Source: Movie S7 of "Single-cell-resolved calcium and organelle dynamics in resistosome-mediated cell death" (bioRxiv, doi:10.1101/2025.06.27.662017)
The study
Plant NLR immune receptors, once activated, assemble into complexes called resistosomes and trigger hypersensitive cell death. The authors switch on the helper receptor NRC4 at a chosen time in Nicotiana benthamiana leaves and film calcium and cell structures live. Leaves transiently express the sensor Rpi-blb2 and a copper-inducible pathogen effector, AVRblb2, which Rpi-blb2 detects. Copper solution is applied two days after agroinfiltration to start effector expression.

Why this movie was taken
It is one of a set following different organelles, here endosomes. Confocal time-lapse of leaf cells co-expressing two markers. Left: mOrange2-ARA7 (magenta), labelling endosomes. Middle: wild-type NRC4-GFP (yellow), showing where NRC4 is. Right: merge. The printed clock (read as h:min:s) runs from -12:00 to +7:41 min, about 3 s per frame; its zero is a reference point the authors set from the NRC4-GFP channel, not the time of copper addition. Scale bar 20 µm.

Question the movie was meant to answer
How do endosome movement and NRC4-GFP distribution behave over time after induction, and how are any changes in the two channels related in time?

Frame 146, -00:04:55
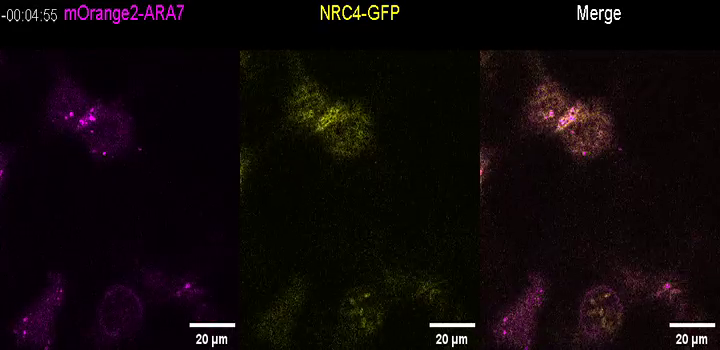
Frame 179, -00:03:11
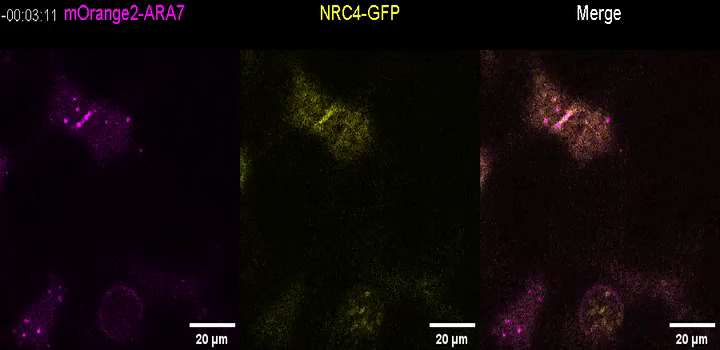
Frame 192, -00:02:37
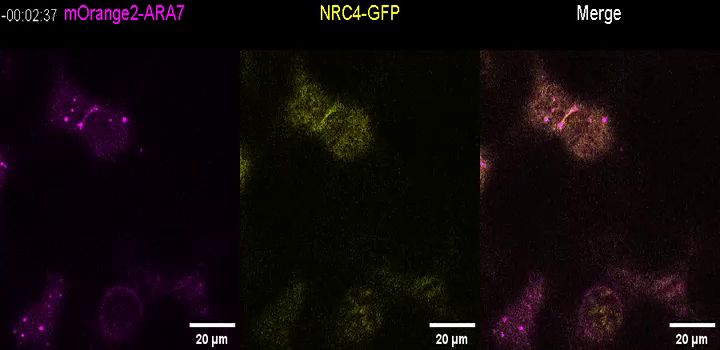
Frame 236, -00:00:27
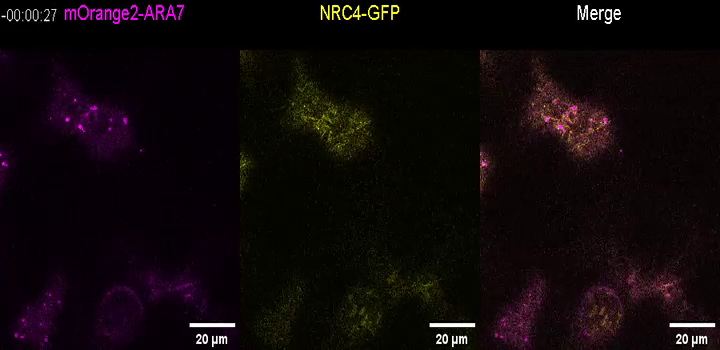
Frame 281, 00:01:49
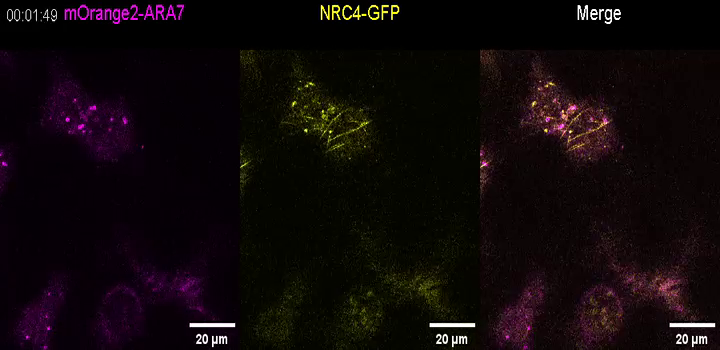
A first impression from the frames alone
NRC4 leaves the cytoplasmic strand while ARA7 still marks it. Seen: up to about -2:30 NRC4 and ARA7 outline the strand together. By about -1:55 NRC4 no longer stands out there, although ARA7 marks it until about -1:10, and the surrounding NRC4 haze is near its maximum. Inference: NRC4 moves from cytosol to plasma membrane as an even, unclustered pool before condensing, giving recruitment first and clustering second. The divergence from ARA7 acts as an internal control against a simple focus shift, but endosomes on the strand may keep ARA7 visible there.

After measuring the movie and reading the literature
Immune receptor fades from strand before clusters show
In the one strand that could be followed in this movie, the plant immune receptor NRC4 fades sharply about two minutes before its clusters become obvious while an endosome marker stays, and faint fixed NRC4 filaments begin to appear at about the same time.

The decisive test could not be run: the movie pairing wild-type NRC4 with a free cytosolic marker (S4) would not open, and this movie has no plasma membrane marker. What follows rests on one strand in one cell, with partial support elsewhere.

When NRC4 is switched on it is expected to leave the cytosol and collect at the plasma membrane. A strand of cytoplasm crossing the focal plane shows cytosol apart from the cortex. The first reader saw NRC4 leave it while the endosome marker ARA7 stayed.

That is seen. In the strand's middle, NRC4 excess over the flanks falls from about 55 grey levels at -2:16 to 22 at -1:47, with a fitted step at -126 s, while ARA7 stays at 35 to 45. Random strips give a 95% range within about ±18. A focus change is unlikely because ARA7 is steady, and endosome glare fades too quickly to fill the strand. The loss is not complete: NRC4 excess rebounds to 39 at frames 217-221, when a new NRC4 patch and filaments enter the strip.

Two of five other movies agree, one partly. NRC4-3A falls from 0.26 to about 0.1 of the signal of cytosolic mRFP strands, though it returns to 0.32 late and falls as fine puncta appear. With an ER marker, NRC4 fades ahead of the ER in one of two strands; the other loses both together. Withdrawal of NRC4 from the cytosol is the best reading, at about 65%. Drainage of dying strands, at about 20%, remains open for wild type.

The claimed sequence, an even unclustered membrane pool and then clustering, is not supported in this cell. The surrounding haze rises only a few per cent, to a level reached nine minutes earlier. Faint filaments at their final positions are visible in averaged frames 211-217, and similarity to the final pattern goes from 0.43 at -2:04 to 0.57 at -1:40. It was already above its baseline maximum at -3:00, perhaps because arrested cytoplasm keeps its texture.

The general finding is the authors' own: separation from cytosolic mRFP (Fig. S3) and membrane enrichment before puncta (Fig. 3). Their montage of this cell has the strand at -3 min and not at 0, skipping the interval. What is left is a timing detail worth checking in raw data with a membrane marker, not a new phenomenon.

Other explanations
1. Cytosol drains from or thins in the strand, leaving membrane and ARA7: about 20%. For: S14 lower strand loses both markers by about -1:50 to -1:37; the paper reports transvacuolar strands bulging about 2 min before puncta. Against: mRFP stays in strands that NRC4-3A leaves, but that variant does not kill the cell, so wild type is untested.
2. Strand moves out of focus: about 5%. Against: steady ARA7 strand and flanks.
3. ARA7 persistence is only endosomes: about 10% as unresolved endosomes; glare excluded. NRC4 loss would stand, but the internal control would weaken.
4. Bleaching or display scaling: under 2%; NRC4 haze rises slightly as the strand drops.
5. NRC4 taken straight into filaments and patches at the neck, with no even membrane stage: compatible with the data and not separable from the best explanation.
Rivals 3 and 5 overlap with the best explanation, so figures do not sum to 100%.

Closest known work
Nearest: the source preprint 10.1101/2025.06.27.662017 (opened by passages; figures 23-26). Same: NRC4 leaves the cytosolic pool and enriches at the periphery before visible puncta. Different: it uses Pearson coefficient and membrane intensity, not strands against a membrane marker.
PMC10410763 (opened by passages): helper NLRs associate with the plasma membrane and form puncta on activation, citing earlier NRC4 puncta work. Passages read show confocal images and fractionation, no timed loss from strands.
PMC9975940 and PMC9975942 (not opened, abstracts' openings): NRC oligomerization on activation.
Left as new: only the timing in one strand and one cell, and early filament signal before the printed zero.

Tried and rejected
First null test gave only 3 valid strips; redone with 400 per window.
S14 upper strand was first contaminated by a plastid; redone with plastids masked.
S6 is pseudocoloured and calcium changes its signal, so no strand ratio was measured. S3 has no second marker and S15 no visible strand. S4 could not be opened.
The haze rise was not used as proof of recruitment, since an equal value occurs at f31-40.

